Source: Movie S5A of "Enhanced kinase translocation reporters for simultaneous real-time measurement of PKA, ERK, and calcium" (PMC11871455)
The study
The authors build kinase translocation reporters for PKA and ERK and test them in live HEK293 cells and mouse sensory neurons. Such a reporter is designed to sit more in the nucleus when its kinase is inactive and more in the cytoplasm when it is active; the readout is the cytoplasm/nucleus ratio.

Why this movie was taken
To follow the PKA reporter during serial drug additions. HEK293 cells stably express ePKA-KTR1.2/tdTomato (PKA reporter, the red signal here), eERK-KTR1.2/emiRFP670 (ERK reporter) and ER/mTagBFP2 (endoplasmic reticulum marker); the last two are not shown. Single panel, widefield, 20x objective, 37 °C, one image per minute; printed clock (h:min:s) 00:00:00 to 01:38:00. Added in turn: EGF (growth factor acting on the ERK pathway) at 3 min, forskolin (Fsk, adenylate cyclase activator) at 23 min, VX11e (ERK inhibitor) at 43 min, H89 (PKA inhibitor) at 68 min. Labels in the frames name the drugs present. No scale bar is visible in the frames checked.

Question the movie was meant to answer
Does the distribution of the PKA reporter between nucleus and cytoplasm change after each addition, and if so when and in which direction?

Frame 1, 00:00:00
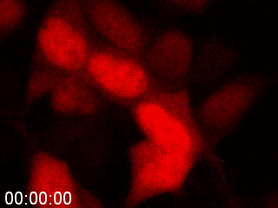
PKA in these HEK293 cells is mostly quiet before any drug arrives. In resting cells, regulatory subunits hold the catalytic subunits inactive; when adenylate cyclase raises cAMP, the catalytic subunits are freed and phosphorylate their targets. The ePKA-KTR1.2 reporter is one such target: in translocation reporters generally, phosphorylation weakens nuclear import and favours export, so the protein shifts to the cytoplasm within minutes and returns when phosphatases outpace the kinase.

Here the reporter fills oval nuclei, with only a faint cytoplasmic rim around the two clearest cells in the upper left, as expected for low basal PKA activity. The dim cytoplasm still holds some reporter, so cycling probably continues with import dominant. Cells differ widely in total signal, which most likely reflects expression level; activity must be read from each cell's cytoplasm/nucleus ratio. In the brightest, overlapping cells, near-saturated and out-of-focus light blurs that boundary, so their state is less certain.

The drug series asks whether the reporter is specific. Forskolin should drive it out of nuclei and H89 should bring it back, whereas EGF and VX11e, which act on the ERK pathway, should move it little unless the pathways cross-talk.

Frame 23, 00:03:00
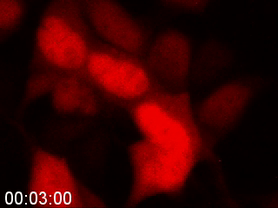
The PKA reporter has held a steady distribution through the three-minute baseline, so PKA and the phosphatases opposing it appear to be in balance in these unstimulated cells. In the two clearest cells the nuclei stay well filled and the cytoplasmic rim stays faint. The dimmer neighbours show no consistent shift either, and the small differences in brightness and position are no larger than those from one minute to the next. Faint darker patches inside the upper-left nucleus are probably nucleoli, which would exclude the reporter and would support reading these ovals as nuclei.

A steady distribution does not mean the reporter is immobile: import and export probably continue at matched rates, which one image per minute cannot show. EGF is due at this time point, but the frame carries no drug label yet, so I treat it as the end of the baseline rather than as evidence about EGF. Later shifts can be compared with this nuclear-dominant state.

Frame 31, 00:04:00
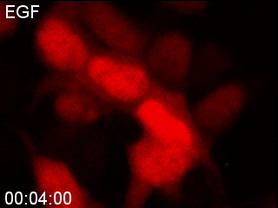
PKA activity shows no clear rise in the first frame labelled EGF: the ePKA-KTR1.2 reporter remains nuclear-dominant in the two clearest cells. EGF acts through its receptor and Ras-Raf-MEK to activate ERK, and the PKA reporter should respond only if there is cross-talk or imperfect selectivity. The nuclei dim by only a few percent, no more than they varied during the baseline, and the possible nucleoli stay as distinct as before. One minute is also early for a translocation readout, so a delayed response remains open.

The cells themselves did move. The small cell beneath the upper-left pair has shifted and the broad extension beside it has thinned, while the brightest pair overlap less, leaving one elongated bright nucleus distinct from a dimmer, rounder neighbour. HEK293 cells adhere weakly, so fluid flow during the addition is a likely cause; EGF-driven actin remodelling, known in other cells, could contribute.

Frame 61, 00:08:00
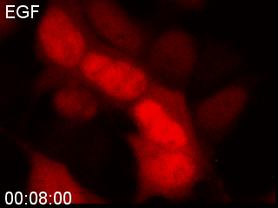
PKA still shows no clear sign of activation five minutes into EGF: the ePKA-KTR1.2 reporter remains concentrated in the nuclei of the two clearest upper-left cells. Their nuclei have dimmed by roughly a tenth since 4 min, but their cytoplasm has not brightened, so this is not yet evidence of export. The companion recording of the ERK reporter in these same cells shows that reporter already leaving nuclei by 8 min. The EGF pathway is therefore working, and the PKA reporter is not following it at the same pace; a slower or smaller response remains possible.

The clearest change is in the bright pair. The lower cell, a nearly uniform rounded mass at 4 min, shows a distinct nucleus by about 6 min, with a possible nucleolus, and the nucleus stands out further by 8 min as the cytoplasm beside it dims. It is now separated from the elongated nucleus by dimmer cytoplasm. This is the opposite of reporter export. The cell probably flattened, thinning the cytoplasm over and under its nucleus, perhaps through EGF-driven actin remodelling or resettling after the addition.

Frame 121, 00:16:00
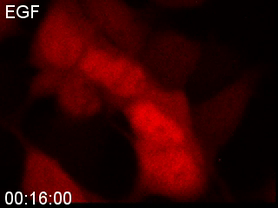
The PKA reporter is now shifting partly out of the nuclei under EGF, but unequally between cells. From about 10 to 16 min the two clear upper-left nuclei dim by about a fifth while the cytoplasm at the edge of the first brightens. The two dim cells on the right go furthest, their nuclei almost level with their cytoplasm. The elongated nucleus lags at roughly twice its cytoplasm; it began so close to saturation that an early loss could be hidden.

Bleaching alone should dim both compartments. Cells also spread during this interval, most clearly the right-hand cell, which broadens into a triangle, and the first upper-left cell; this brings cytoplasm into view and could alter the apparent ratio.

The companion recording shows the ERK reporter already excluded from most of these same nuclei by 16 min, so ERK activation precedes and exceeds this partial shift. That timing is compatible with an ERK-dependent effect but does not prove one. EGF may modestly raise PKA activity, ERK may affect the reporter or its transport, or RSK may phosphorylate it: RSK lies downstream of ERK, responds to EGF in HEK293 cells and prefers basic R/K-x-R-x-x-S/T sites, as other AGC-family kinases do (PMC10945272), and PKA belongs to that family.

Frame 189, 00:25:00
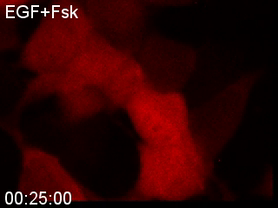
PKA now drives the reporter rapidly out of the nuclei: within two minutes of the scheduled forskolin addition, nuclear dominance is collapsing in every readable cell. From 16 to 23 min the EGF-phase drift continued slowly, and the elongated nucleus fell from about twice to about 1.6 times its cytoplasm. By 25 min it is only about 1.3 times as bright, because the nucleus dims while its cytoplasm brightens. The two upper-left nuclei have nearly merged with their cytoplasm, and the nucleus of the lower bright cell and those of the dim right-hand cells are already slightly dimmer than theirs. Loss on one side and gain on the other argues for redistribution rather than bleaching, and dark spots, probably nucleoli, remain visible in the elongated nucleus.

Forskolin activates adenylate cyclase, so rising cAMP would free PKA catalytic subunits, whose phosphorylation of the reporter tips transport toward export. The EGF shift was therefore submaximal, though its cause stays open.

The upper-left cells also broaden and change outline, perhaps from fluid flow or PKA-dependent cytoskeletal relaxation, which could lower nuclear contrast somewhat.

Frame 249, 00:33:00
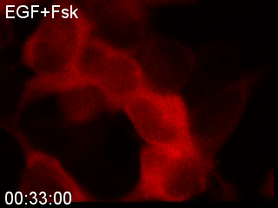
PKA activity is now high enough to reverse the reporter's distribution everywhere it can be read: ePKA-KTR1.2 has gone from near equality to clear nuclear exclusion. Cells cross over at different times. The lower bright cell and the cell at the lower left lead, their nuclei darkening by about 26 min; the upper-left nucleus follows at about 27 min, and the elongated nucleus, which began with the strongest measured nuclear dominance, is last, at about 27 to 28 min. By 33 min the elongated nucleus has fallen to about two thirds of its cytoplasm and the lower one to less than half. The small cell beneath the upper-left pair shows it less clearly.

Blur or spreading could flatten nuclear contrast but would not readily invert it in several cells of nearly stable shape, so this supports true export over the optical explanations. The lag after forskolin probably reflects cAMP build-up, phosphorylation and then slow emptying of the nuclear pool. Ten minutes in, there is no sign of reversal, so phosphodiesterases and phosphatases are not yet outpacing the stimulus. Some remaining nuclear signal is probably widefield light from cytoplasm above and below. EGF remains present, so a contribution from it cannot be separated.

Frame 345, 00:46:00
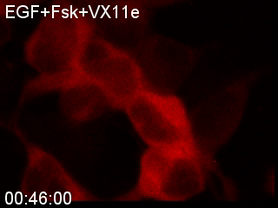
PKA activity stays high through 23 minutes of forskolin, and blocking ERK has not visibly undone the reporter's export in the first three minutes. The elongated nucleus darkens to about half its cytoplasm and the lower bright cell's nucleus to about a third by roughly 37 to 39 min; both then hold nearly steady, including after the scheduled VX11e addition at 43 min. This plateau suggests that phosphorylation and dephosphorylation, and export and import, have reached a new balance, with cAMP still elevated.

The upper-left nucleus settles at a shallower exclusion, about three quarters to four fifths of its cytoplasm, and also holds; widefield light from cytoplasm above and below it may limit the contrast. Most cells dim together by a few percent to a tenth in the single frame after VX11e arrives. That is too abrupt for bleaching and is shared by nucleus and cytoplasm, so it probably comes from the addition itself and leaves the compartment ratio nearly unchanged.

Continued exclusion argues against a strong, rapid ERK requirement, although three minutes is early. With forskolin present, strong PKA drive could also mask any smaller ERK contribution of the kind EGF might have made.

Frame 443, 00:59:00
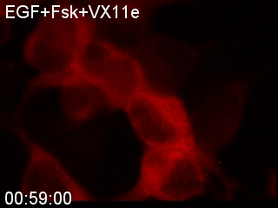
PKA output stays high: ePKA-KTR1.2 remains excluded from the elongated nucleus and from the nucleus of the lower bright cell through 16 minutes of VX11e. That is comparable to the time EGF took to produce its partial shift and longer than forskolin needed for reversal, so ERK inhibition on this timescale does not visibly return the reporter to nuclei. In the companion recording of these same cells the ERK reporter is clearly nuclear again by 59 min. It had begun to return under forskolin, before VX11e, so VX11e is not the only cause, but ERK output is evidently low while PKA-reporter export persists. Sustained export therefore probably needs little ongoing ERK activity, although a small contribution could be hidden beneath the forskolin drive.

The lower bright cell's nucleus holds at about a third of its cytoplasm. Exclusion softens slightly in the elongated nucleus and in the dim right-hand cell, mainly because their cytoplasm dims while the nuclei scarcely change, which fits slow bleaching or a small change in cell thickness better than substantial re-import. H89 can now test whether this held state depends on PKA.

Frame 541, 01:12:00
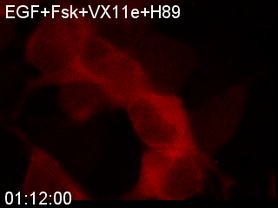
PKA's hold on the reporter is starting to loosen: within about four minutes of the scheduled H89 addition, ePKA-KTR1.2 is re-entering nuclei. Until 67 min exclusion held almost unchanged in the bright cells, completing 24 minutes of VX11e without clear return and further weakening the case that ongoing ERK activity is needed. From 69 min cytoplasm dims as nuclei begin to brighten. By 72 min the elongated nucleus has risen from a little over half to about 0.7 of its cytoplasm, the lower bright cell's nucleus from about 0.33 to 0.4, and the cell at the lower left has lost much of its dark nuclear area. The bright nuclei remain dimmer than cytoplasm, so the reversal is only partial.

H89 competes with ATP at the kinase rather than lowering cAMP, so phosphatases would probably now strip the reporter and let import gain. Nuclei brighten while cytoplasm dims, which bleaching cannot produce. H89 also inhibits RSK, MSK1 and ROCK2 in vitro and acts in cells lacking PKA (PMC6391403), so the return supports PKA dependence without proving it alone.

The arm that the upper-left cells extend to the left also begins to thin within these first minutes.

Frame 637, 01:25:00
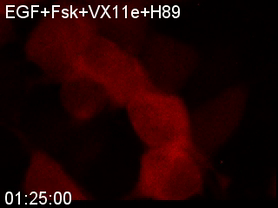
PKA's output keeps falling under H89: ePKA-KTR1.2 continues to refill nuclei, though about 17 minutes after the scheduled addition it has not returned to the nuclear-dominant baseline. The elongated nucleus brightens gradually while its cytoplasm dims, and by 85 min the two nearly match. The lower bright cell's nucleus brightens too but reaches only about 0.6 of its cytoplasm, so cells recover at different rates. Opposite changes in the two compartments of both cells support re-import over bleaching.

Return is slower than forskolin-driven export. Forskolin presumably still keeps cAMP high, so incomplete kinase block, slow dephosphorylation or slow import could each limit it.

Cells also change shape. The arm that the upper-left cells extended to the left fades to a fraction of its earlier brightness relative to the cell body, much more than bleaching explains, so it has retracted or thinned. The threads at lower right fade although one tip stays visible, and the small cell beneath the upper-left pair looks rounder. In prostate cancer cells PKA promotes processes by restraining RhoA, and ROCK inhibition also lengthens them (PMC3510439). Retraction here would therefore fit lost PKA restraint on contractility better than H89's off-target ROCK inhibition, but stress is equally possible; thickening could mask some nuclear contrast.

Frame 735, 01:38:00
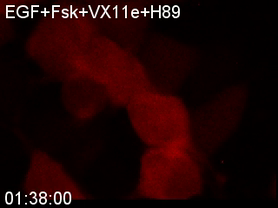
PKA's remaining hold on the reporter weakens only a little further under H89, and return has nearly stalled: the movie ends with several cells near equality rather than back at the nuclear-dominant baseline. The elongated-nucleus cell becomes almost uniform, and the upper-left cells and the lower-left cell are close to it. The lower bright cell levels off from about 90 min with its nucleus still about a third dimmer than the cytoplasm beside it. Overall dimming continues, probably from bleaching, but that alone would not erase the contrast between compartments.

Thirty minutes after scheduled H89 addition, the shortfall probably reflects residual kinase activity under sustained cAMP, or slow dephosphorylation and import; the movie cannot separate these. The small cell remains rounded without progressing further, so its shape change appears to have stabilised.

Across the series, EGF gave a delayed, partial export that varied between cells, forskolin a fast and complete reversal, VX11e no clear return, and H89 a slow, partial one. This fits a mainly PKA-driven reporter, but the EGF-phase shift remains unexplained.

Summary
PKA activity sets where ePKA-KTR1.2 accumulates: phosphorylation is designed to favour nuclear export, and dephosphorylation lets import regain ground. In these HEK293 cells the reporter began nuclear-dominant (0–3 min), consistent with low basal PKA activity. Under EGF it stayed nuclear at 8 min, then moved partly into the cytoplasm from about 10 to 16 min: the dim right-hand cells came close to equality while the elongated nucleus, near saturation at first, still held about twice its cytoplasm. Forskolin, which should raise cAMP and free PKA's catalytic subunits, cut that to about 1.3 by 25 min. Nuclei became dimmer than cytoplasm at about 25–28 min, the lower bright cell before the elongated one, and exclusion levelled off near 37–39 min at about half and a third of cytoplasm in the two brightest cells. It persisted through VX11e (43–67 min). After H89 at 68 min, the reporter began returning by about 70–72 min, and several cells ended near equality at 98 min. Phosphatases probably outpaced the inhibited kinase, but baseline was not restored. Overall dimming probably reflects mostly bleaching, plus an abrupt drop at the VX11e addition; neither would invert the compartment contrast.

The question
The movie answers this partly: clearly for forskolin, less firmly for the other drugs. Forskolin moved the reporter from nucleus to cytoplasm within minutes (25 and 33 min against 23 min). H89 moved it back slowly and incompletely (72, 85 and 98 min against 67 min), with nuclei brightening while cytoplasm dimmed. EGF was followed by a delayed, partial outward shift (16 against 8 min), whose cause is unresolved. VX11e gave no clear return (46 and 59 min), although the companion recording shows the ERK reporter back in these nuclei by 59 min; strong PKA drive could still mask a small effect. There is no vehicle control, drugs accumulate, cells spread during the EGF phase, and only a few cells can be read, some saturated at first.

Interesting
First, the delayed EGF-phase export followed ERK activation: in the companion recording the ERK reporter left these nuclei earlier and more completely. Modest PKA activation, ERK acting on the reporter or its transport, or the ERK-activated kinase RSK, which prefers basic sites as other AGC-family kinases do (PMC10945272), could each explain it. I am fairly sure of the shift, unsure of its cause, and spreading may exaggerate it. EGF alone with PKA, ERK or RSK inhibitor pretreatment, vehicle, and a phosphosite-mutant reporter would separate these.

Second, H89 return was slower than forskolin-driven export and varied: the elongated nucleus nearly matched its cytoplasm by 85 min, while the lower bright cell levelled off about a third dimmer. In the paper's recording of forskolin then H89 without EGF, the brightest cell became nuclear-dominant again about ten minutes after H89; with EGF also present (Movie S4A) the readable cells did not. That contrast rests on few cells and different lines. Residual PKA activity, phosphatase capacity or import rate could differ. Forskolin washout, H89 dose series, H89 with and without EGF, phosphatase inhibition and single-cell ratios would test it.

Third, after H89 the left-hand arm of the upper-left cells retracted or thinned from about 69 min, and the small cell beneath them looked rounder. PKA restrains RhoA in other cells, and ROCK inhibition lengthens processes there (PMC3510439), so lost PKA restraint fits better than off-target ROCK inhibition; stress remains possible. I am fairly sure of the fading, less of its cause. Membrane and actin markers, H89 alone, a selective PKA inhibitor and a ROCK inhibitor would help.

